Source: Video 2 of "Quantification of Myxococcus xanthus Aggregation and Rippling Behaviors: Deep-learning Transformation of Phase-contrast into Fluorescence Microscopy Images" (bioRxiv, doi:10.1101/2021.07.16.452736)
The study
The authors film starving M. xanthus by phase contrast and fluorescence in the same field, and train neural networks to compute a fluorescence image from the phase-contrast one. Cells (strain LS3908, expressing tdTomato with IPTG) lie on 1% agarose with TPM starvation buffer at 32°C.

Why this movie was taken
It sets real images beside computed ones for one training-set movie (2.5 or 5 × 10^9 cells/mL; which is not stated). Top row, left to right: phase-contrast input, real tdTomato fluorescence, image computed by pix2pixHD, image computed by the authors' pix2pixHD-HE. The lower row appears to be the histogram-equalized version of the three fluorescence panels, which raises contrast in dim areas. Brighter fluorescence means more cells; phase-contrast brightness does not track density. The paper calls dense cell masses aggregates, and paths of moving cells between them streams. Images were taken every 60 s for 24 h from the onset of starvation; no clock or scale bar is printed.

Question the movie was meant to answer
How does the distribution of cells change over 24 h, and how do the two computed images compare with the real fluorescence?

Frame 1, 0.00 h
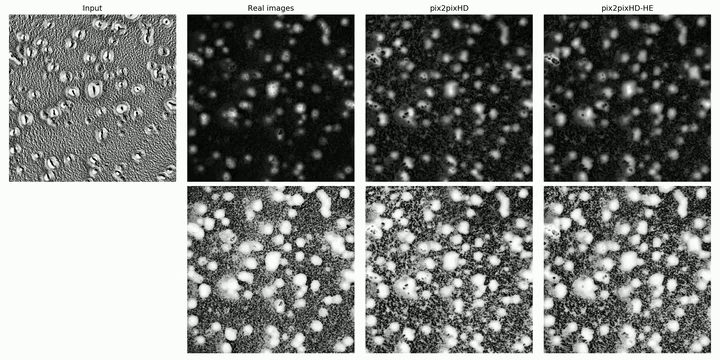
Myxococcus xanthus is a rod-shaped soil bacterium that glides on surfaces, using type IV pili to move in groups and a second motility system that drives individual cells. When nutrients run out, (p)ppGpp and exchanged signals such as A- and C-signal normally change how cells move and reverse, so they gather into aggregates, often with streams, that can mature into spore-filled fruiting bodies. TPM buffer supplies no food, so the cells must rearrange largely with the population they have. tdTomato reports where they accumulate, and the networks must infer that density from phase contrast, where a thick mound appears as a dark core with a bright halo.

At the onset of starvation the cells are already uneven: about 50 compact, rounded clumps, a few elongated or touching, sit on a thinner, grainy layer with no clear streams. These are probably clumps carried over from the dense suspension, as described for similar M. xanthus preparations (PMC12368150), because starvation-induced aggregates usually take hours to form. Whether they persist or disperse will test that.

A few real clumps, including the largest, already hold small dark pits where tdTomato is missing. Both computed images place the main clumps correctly, but put pits in the wrong clumps, smooth the largest one, and render the sparse layer brighter and more mottled than real tdTomato, pix2pixHD slightly more so.

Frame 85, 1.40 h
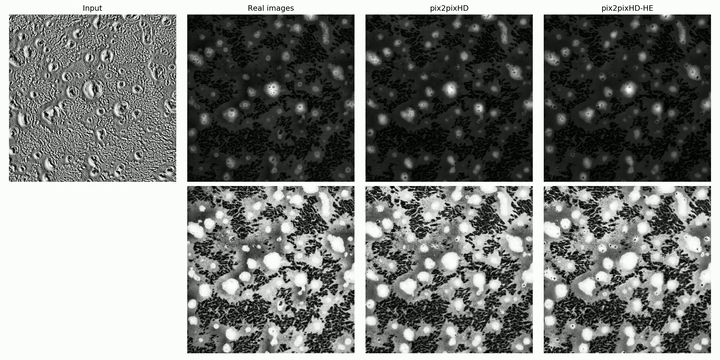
The starting clumps are dispersing, which supports the idea that they were carried over from the suspension and were not built by starvation. Many small clumps shrink and fade in real tdTomato relative to the largest, which persists; each frame seems scaled to its brightest spot, so only relative fading can be read. Apron-like sheets of intermediate density appear around the clumps within the first half hour, then widen and join. Cells may be gliding outward from the clump edges over the agarose, but in other starving M. xanthus motility is low for the first several hours (PMC10654071), so passive flattening as liquid soaks in could contribute much of this.

Between the sheets, the fine-grained layer steadily coarsens into bands around elongated, nearly cell-free gaps. Rod-shaped cells that meet side by side tend to align and stick through pili and exopolysaccharide, which would open such gaps. There are still no long streams feeding aggregates, so this looks like spreading before developmental aggregation.

Both computed images now closely match the real sheets and gaps, and their early excess mottling has gone by about 1 h. Pits remain their clearest error: the largest clump keeps the pits it started with, yet both networks still render it nearly smooth while pitting some others.

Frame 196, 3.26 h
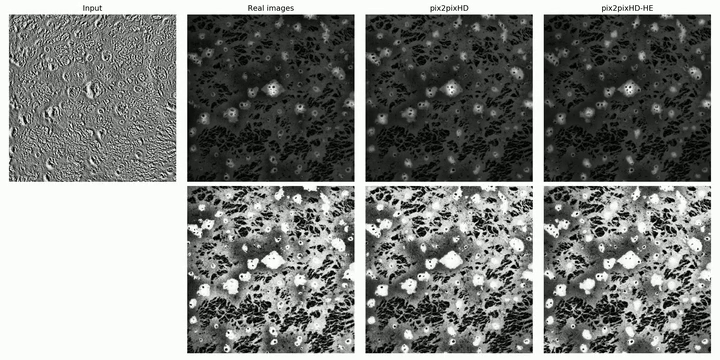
Cells keep leaving the starting clumps and spreading across the agarose. In real tdTomato, clumps shrink and lose their rounded outlines, and an elongated one breaks into pieces late in the interval, while their phase-contrast relief weakens. The largest clump persists but becomes angular, so adhesion probably still holds its core as its edge loosens.

Dark pits sharpen in many real clumps, mainly after about 2 h. In the largest clump they stay where they were at the start, so they are probably fixed, non-fluorescent spots, such as debris or lysed cells, uncovered as the mound thins. Holes left by departing cells are possible too.

Elsewhere, sheets encroach on the gapped areas, where the fine mesh gradually coarsens into fewer, wider gaps separated by thicker bands. This fits continued side-by-side alignment and cohesion. No long streams feed the clumps, so aggregation has not visibly begun. Near 3.1 h real tdTomato darkens to about a third and recovers within three minutes, with an unchanged layout after equalization, so the cells did not cause it.

Both networks follow this remodelling and now recover the largest clump's pits, but render some clumps fuller and less pitted than real tdTomato, especially pix2pixHD-HE.

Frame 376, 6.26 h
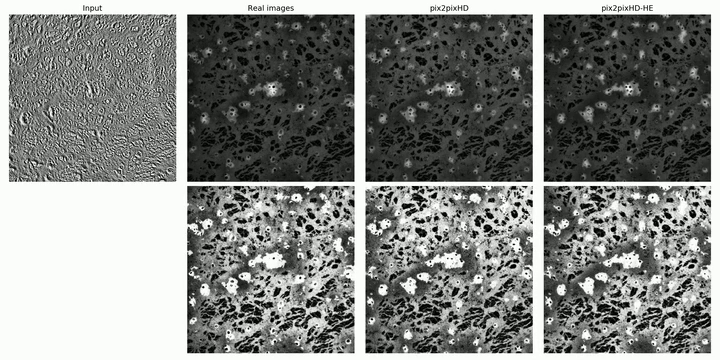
The population is still evening out rather than aggregating. Smaller clumps keep shrinking in real tdTomato, and the mounds' phase-contrast relief flattens further, so cells are probably still gliding from the starting clumps into the surrounding layer.

The largest clump behaves differently. By about 4.3 h a dense bridge joins it to its smaller neighbour, and the pair then becomes a ragged, pitted, elongated mass. Cells spreading from both and sticking on contact could explain this; directed streaming is less likely, because no long stream feeds the mass.

The fine mesh also opens up: cells bridge and fill narrow gaps, leaving fewer, more separate, often rounder holes in a more continuous layer. Elongated gaps persist mainly in the lower field, where side-by-side alignment probably remains strongest. Starvation signalling may be under way, but tdTomato reports only where cells are.

Both networks capture the bridge and gaps, but exaggerate the bridge's brightness and raggedness, and pix2pixHD-HE renders some smaller clumps fuller than the real signal.

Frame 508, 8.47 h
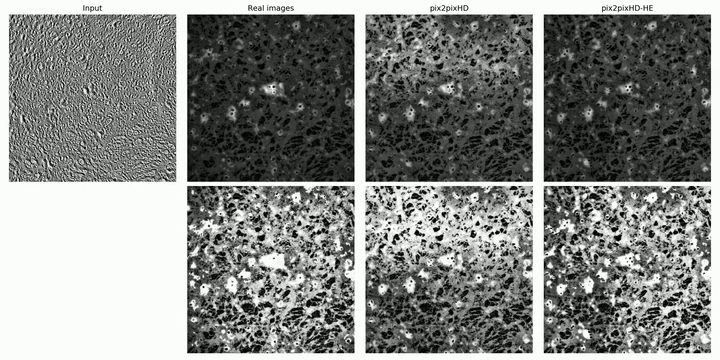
The cell layer spends most of this interval slowly evening out, then reorganizes faster after about 7.7 h. Until then, cells keep leaving the starting clumps, and the ragged central mass loses its bridge to its neighbour, so that joining was transient and not the start of a growing aggregate.

By 8.1 h, and more by 8.5 h, bands of cells divide the broad gaps, while many small gaps open in previously continuous layer, including near the clumps. Phase contrast also becomes finer-grained, supporting a real rearrangement, though a focus shift could add to it. Cells are probably moving more collectively, aligning and sticking into narrow strands while crossing open agarose. Starvation signals that change reversals could drive this, perhaps ahead of streaming, but no long streams or new aggregates have formed.

pix2pixHD now invents a broad, dense region across the upper field that real tdTomato lacks; pix2pixHD-HE stays closer to the true density, so its prediction better withstands the changed phase texture.

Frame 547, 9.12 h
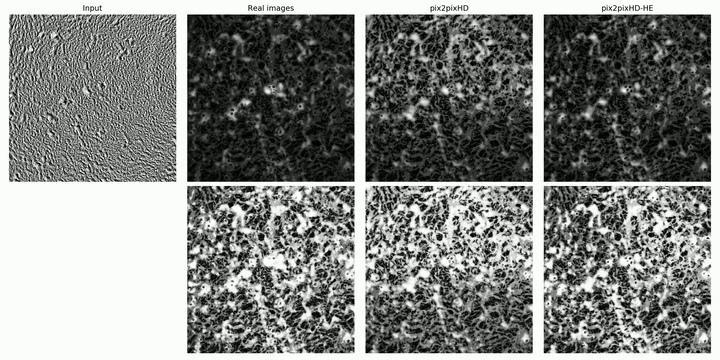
The cells have switched from spreading out to gathering. The broad layer breaks up into a fine net of strands, fastest after about 8.8 h, while new dense patches and short thick bands form in the upper field. Cell-poor gaps empty as these patches stand out: the densest twentieth of the field rises from about 13% to 16% of the real tdTomato signal. Because brightness is relative, this share is safer evidence than the dimming of the sheets that existing cells are being drawn out of the layer. The inherited clumps mostly lose their distinct outlines, though the central mass persists, smaller.

By 9.0 h, and more clearly by 9.1 h, a long, narrow band runs from near the central mass toward the lower edge: the first candidate stream. Still images cannot show which way its cells travel. The layout turns over faster than at any earlier time, which fits the burst of motility, with altered reversals, known to follow a quiet first few hours (PMC10654071); C-signal could be involved. The new structures make a focus shift alone an unlikely cause.

Both networks recover the band, but brighten it. pix2pixHD's false dense region breaks into real-looking strands yet stays too bright; pix2pixHD-HE is closer overall, but both make the central mass stand out too little.

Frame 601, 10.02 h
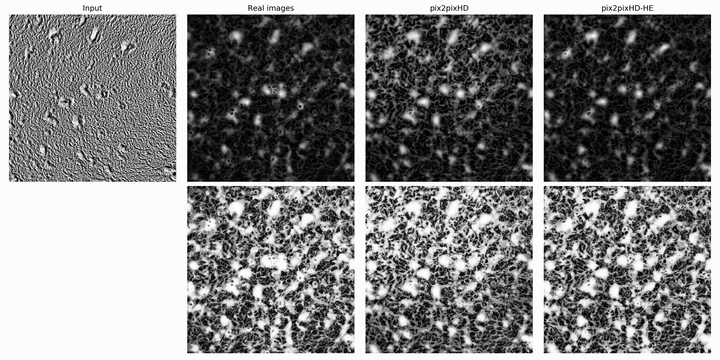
The cells are now building compact aggregates, so the gathering seen earlier has become true aggregation. In real tdTomato, the irregular patches of the upper field condense into rounded or oval mounds, beginning between 9.3 and 9.6 h; one elongated patch shortens and thickens by 10 h. Smaller mounds follow in the lower field. Their phase-contrast relief strengthens as the strands between them thin and dim, so cells are probably being drawn from the net and stacked into layers. In other work, longer runs toward aggregates and slowing inside them drive such accumulation (PMC10654071).

The candidate stream was short-lived: it thickens near the central mass at 9.3 h, then breaks up by 9.4 h, leaving a compact mound near its upper end. Its cells may have collapsed into that mound; aggregates can start without streams (PMC12368150). The central mass separates into bright spots on either side of its pits, which stay in place while the cells around them rearrange. That favours fixed non-fluorescent spots over holes left by moving cells.

Both networks place the mounds well. pix2pixHD's false dense region has broken up, but its upper-field net is still about twice as bright as the real one; pix2pixHD-HE matches the dim background better. Both fill in many of the central pits.

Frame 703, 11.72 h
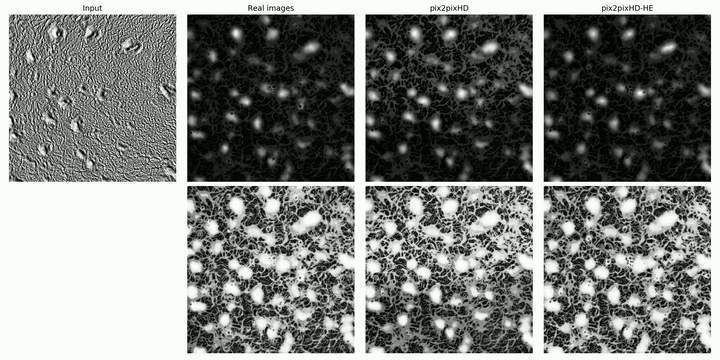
The cells are consolidating their new aggregates, with the fastest remodelling before about 10.9 h. In real tdTomato, the established mounds become smoother and rounder, while many small patches fade or blur into low aprons. Longer stays in large mounds and escape from small ones could produce this selection, as described in other M. xanthus work. Cohesion through pili and exopolysaccharide probably helps round the mounds.

The elongated upper aggregate lengthens again by 10.6 h, then thickens into a broad oval. One end becomes brighter than its trailing tail, so cells are probably piling up there, perhaps after joining a neighbouring patch. Between mounds, the net dims and resolves into thin, connected strands around clear gaps. It may supply cells, but its strands are not clearly streams because their direction of travel is unresolved.

Both networks track the surviving mounds. pix2pixHD still overbrightens the net, mostly in the upper field; pix2pixHD-HE matches it better but adds small pits around the central aggregates that are less evident in real tdTomato.

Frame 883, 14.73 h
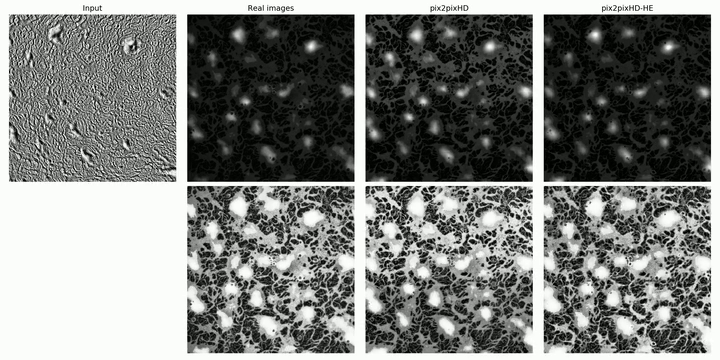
The cells are now thinning out their set of aggregates: weaker mounds dissolve while a few large ones persist. In real tdTomato, one of the upper mounds fades steadily and nearly loses its phase-contrast relief by about 13.2 h, and several central mounds flatten too; distinct dense masses fall from about 32 to 19. In other M. xanthus movies small aggregates disperse because nearby cells make longer runs away from them (PMC10654071). The elongated upper aggregate gradually loses its tail and becomes a compact mound, supporting the idea that its cells were piling up at one end, though some tail cells may have dispersed. In the lower field, adjacent mounds fuse into one oval mass by about 13.2 h.

Around them, strands widen and join into flat, even sheets with sharper-edged gaps. Cells released from failing mounds probably feed these thin layers, so traffic no longer runs only toward aggregates. A sudden drop in sheet brightness near 13.95 h comes without any change in layout, so it is probably an imaging step.

Both networks follow the losses and the fusion. pix2pixHD overbrightens the upper sheets about twofold; pix2pixHD-HE matches them better. Both mostly fill an isolated ringed pit that real tdTomato keeps at the site of an inherited clump.

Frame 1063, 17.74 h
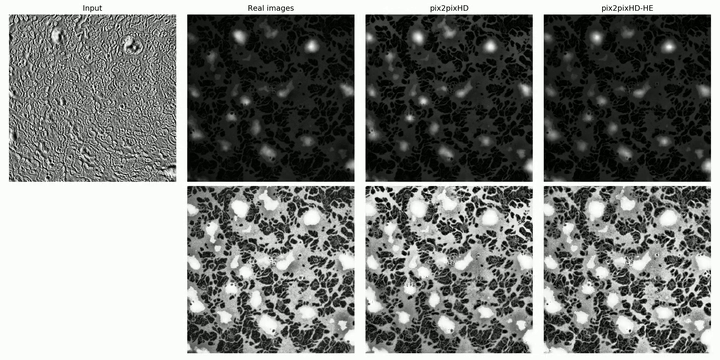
The population is sorting into two states: a few stable mounds and a widening flat layer. In real tdTomato, two large upper mounds persist and one rounds up, keeping clear phase-contrast relief, while most central and lower mounds gradually dim, many losing their relief by about 16.7 h. Larger aggregates probably retain cells better; whether the survivors are forming spores cannot be judged from tdTomato.

Failing mounds often leave low, sharp-edged patches of fairly even density, especially near the lower edge, which probably means they collapse into stacked cell layers a few cells thick. Around them, sheets join into broader plateaus and many thin strands disappear, leaving separate, smooth-edged gaps. Released cells and lateral cohesion probably drive this, although equalization exaggerates the sheets' brightness.

Both networks follow the flattening. pix2pixHD's excess brightness in the sheets lessens, remaining mainly in the upper field; pix2pixHD-HE shrinks one upper mound. Both seem to overbrighten a mass at the lower corner, where phase relief is strong but real tdTomato is modest.

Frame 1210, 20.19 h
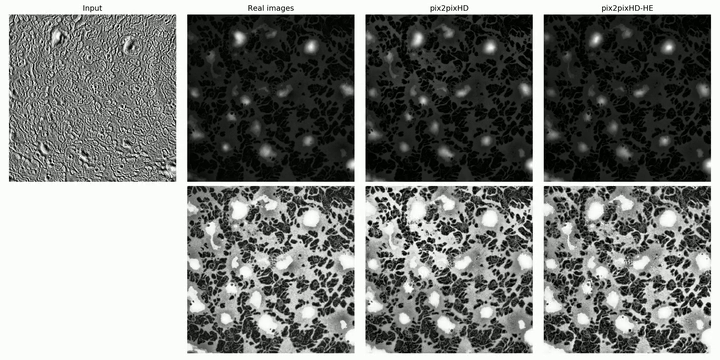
The cells have largely settled: the two large upper mounds persist, and change is now slow and local. In real tdTomato, the weaker central mounds keep fading into the flat sheets. Two of the surviving lower mounds become rounder and show clearer phase-contrast relief by 20.2 h. In the smaller of them the peak brightens by nearly half while its summed signal hardly changes, so its cells are probably compacting in place. This tempers my earlier view that most lower mounds were failing.

The clearest movements are in the upper field. Near the left edge, a small mound's stubby tail and a separate patch beside it thin and join between about 19.2 and 19.4 h into one curved tail. Between 19.9 and 20.2 h, the weak mound between the two large ones sends out a thin, curved arm toward its larger neighbour. Cohering cells gliding in file would produce both shapes, but which way they travel is unresolved. Elsewhere, the gaps largely keep their outlines, so the thin layer has become nearly static. Slowing motility, cohesion or spore formation could contribute, and tdTomato cannot separate them.

Both networks recover the tail and the arm. pix2pixHD again overbrightens and speckles the upper sheets at 20.2 h; pix2pixHD-HE stays closer there but elongates one large upper mound.

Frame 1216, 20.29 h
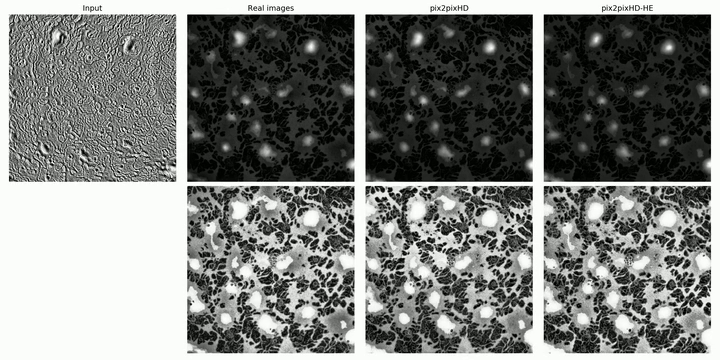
The cells did not visibly rearrange over these six minutes. The two large upper mounds, the weaker mounds, the curved tail and the gaps keep the same layout in real tdTomato at both ends, which fits a nearly static layer, though so short an interval cannot exclude slow gliding within it.

At about 20.23 h real tdTomato disappears into near-uniform noise, with only a faint trace of one upper mound, then returns by 20.28 h with the same layout. Cells could not lose and remake a stable protein, or disperse and rebuild mounds, that quickly, and phase contrast shows them still in place. The excitation light or its shutter probably failed for that exposure. The signal returns with the sheets about a quarter brighter relative to the brightest mound, so brightness before and after the gap should not be compared as cell density.

Both networks keep showing the mounds and gaps through the dropout because they need only phase contrast. pix2pixHD's extra brightness in the upper sheets has nearly gone by 20.29 h, partly because its own output dims and partly because the real sheets return brighter. pix2pixHD-HE hardly changes, so it now renders the sheets too dim.

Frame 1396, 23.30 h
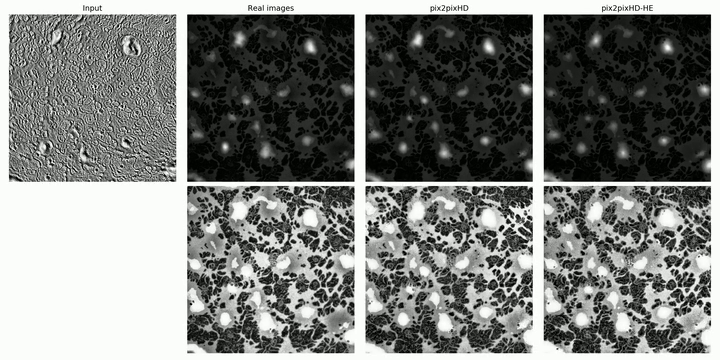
The cells stay in mounds and a nearly static layer, with slow local losses and one clear gain. The curved tail parts from its small mound by about 20.8 h, then shrinks to a short, isolated streak. This settles little about its direction of travel: cells may have drawn into the mound or spread into the surrounding sheet. Several weaker central and lower-corner patches also shrink in real tdTomato, and the arm from the weak upper mound smooths into a lasting arc.

The gain is in one small, rounded lower mound near the left side. Its real tdTomato above the surrounding sheet rises by roughly three-quarters and its phase-contrast relief sharpens, while a lower mound on the other side changes little. It is therefore probably recruiting or stacking cells, beyond packing those it had. Of the two large upper mounds, one narrows and gains a stronger phase-contrast rim from about 21.8 h. Nearby gaps merge into a crescent beside it without opening more cell-poor area, so this is weak evidence for retraction of its edge. Maturation toward fruiting bodies is plausible, but tdTomato cannot show sporulation.

Both networks recover the broken tail and the arc. pix2pixHD's excess in the upper sheets is now small and comes and goes; pix2pixHD-HE renders the sheets slightly too dim and shrinks one upper mound by about a third.

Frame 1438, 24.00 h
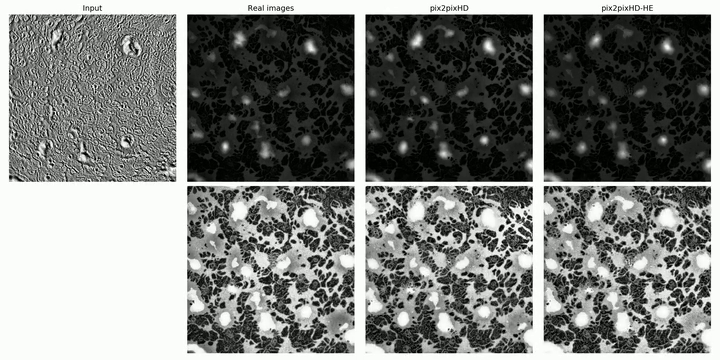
The cells end the 24 h largely settled, with the two large upper mounds, most smaller mounds and most gap outlines in the thin layer barely changing over these last 42 minutes. One small lower mound becomes more compact in phase contrast while its real tdTomato changes little, so its cells are probably packing together in place rather than recruiting many more. The small lower mound near the left side differs: its tdTomato keeps rising, by nearly a fifth relative to the sheet, so late accumulation continues there. The crescent-shaped gap beside one upper mound stays about the same size in real tdTomato.

Over the whole movie, inherited clumps dispersed, a net of cells formed and condensed into mounds, and some mounds then dissolved into flat sheets. The survivors may be maturing into fruiting bodies, but sporulation remains untested here.

Both networks recover this final layout. pix2pixHD slightly overbrightens the upper sheets and breaks up a weak central patch that stays more coherent in real tdTomato; pix2pixHD-HE shrinks one upper mound, and both overbrighten the peak of the mass at the lower corner.

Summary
Starving *M. xanthus* cells redistribute by gliding, sticking and stacking. Other work shows that altered reversals help cells gather into aggregates (PMC10654071). The cells begin in about 50 compact clumps, probably carried over from the suspension. Over the first 6 h most clumps shrink while a continuous, perforated layer spreads between them. After about 7.5 h, and fastest near 9 h, this layer breaks into a fine net of strands, and new dense patches form. Between about 9.3 and 10 h many patches condense into mounds, which grow smoother and rounder by 11.7 h. One candidate stream, near 9.1 h, breaks up by 9.4 h, so sustained streaming was not seen. From about 12 to 20 h weaker mounds fade, and the net becomes flat sheets with sharp-edged gaps. Two large upper mounds and several smaller ones remain, and change is slow to 24 h, although one small lower mound keeps gaining tdTomato. The survivors may be maturing into fruiting bodies, but tdTomato reports cell density, not sporulation.

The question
Real tdTomato shows clumps (0 h), a spread layer (6.26 h), mounds on a net (11.72 h), then fewer mounds among flat sheets (20.19 and 24.00 h). The densest twentieth of the field holds about 24% of the displayed signal at 0 h, 11% at 7.5 h, 22% at 11.7 h and 21% at 24 h. The movie answers this part clearly, although cell paths are unresolved and brightness seems scaled frame by frame, so only relative density can be read. It answers the comparison partly. Both networks place mounds and gaps well. From 8 to 20.2 h pix2pixHD-HE has the smaller pixel error at every intact time point sampled, because pix2pixHD invents a dense upper region around 8.5 h and overbrightens the upper net and sheets, about twofold from 10 to 15 h. Between about 1 and 6 h they differ little. After 20.3 h pix2pixHD is slightly closer on average, because the real sheets return brighter from a one-frame dropout and pix2pixHD-HE renders them too dim and shrinks an upper mound. Both misplace or fill some pits. This is one training-set movie, measured on compressed display images, so it cannot test generalization.

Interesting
1. The layer breaks into a net just before mounds form (7.5–9.3 h), and the layout turns over fastest near 9 h. This fits the motility burst reported after a quiet early phase (PMC10654071). I am confident in the order, but not the cause. Tracking sparse, differently labelled cells in wild type and a *csgA* mutant would test it.

2. The largest starting clump has dark pits from 0 h that stay in place through the 9 h reorganization, and another clump leaves a ringed pit at its old site until about 15 h. They are probably fixed, non-fluorescent objects, not holes made by departing cells. I am confident that they are stationary, not in what they are. A membrane or dead-cell stain, and imaging filtered suspensions without clumps, would test it.

3. Failing mounds often leave flat, sharp-edged sheets of fairly even density, visible at 20.19 h even without equalization. Cells may settle into discrete stacked layers held by lateral cohesion. I am moderately confident in the flatness, less so in the layering. Confocal or height imaging, and mutants lacking pili or exopolysaccharide, would test it.

4. Lower mounds diverge late. One about doubles its tdTomato above the sheet from 20.3 to 24 h, while another gains phase-contrast relief with little change. Recruitment, packing, sporulation or matrix could be responsible; confidence is moderate for the gain and low for its cause, because focus also alters relief. Fixed-focus z-stacks, a sporulation-gene reporter and counts of heat- and sonication-resistant spores would separate these.

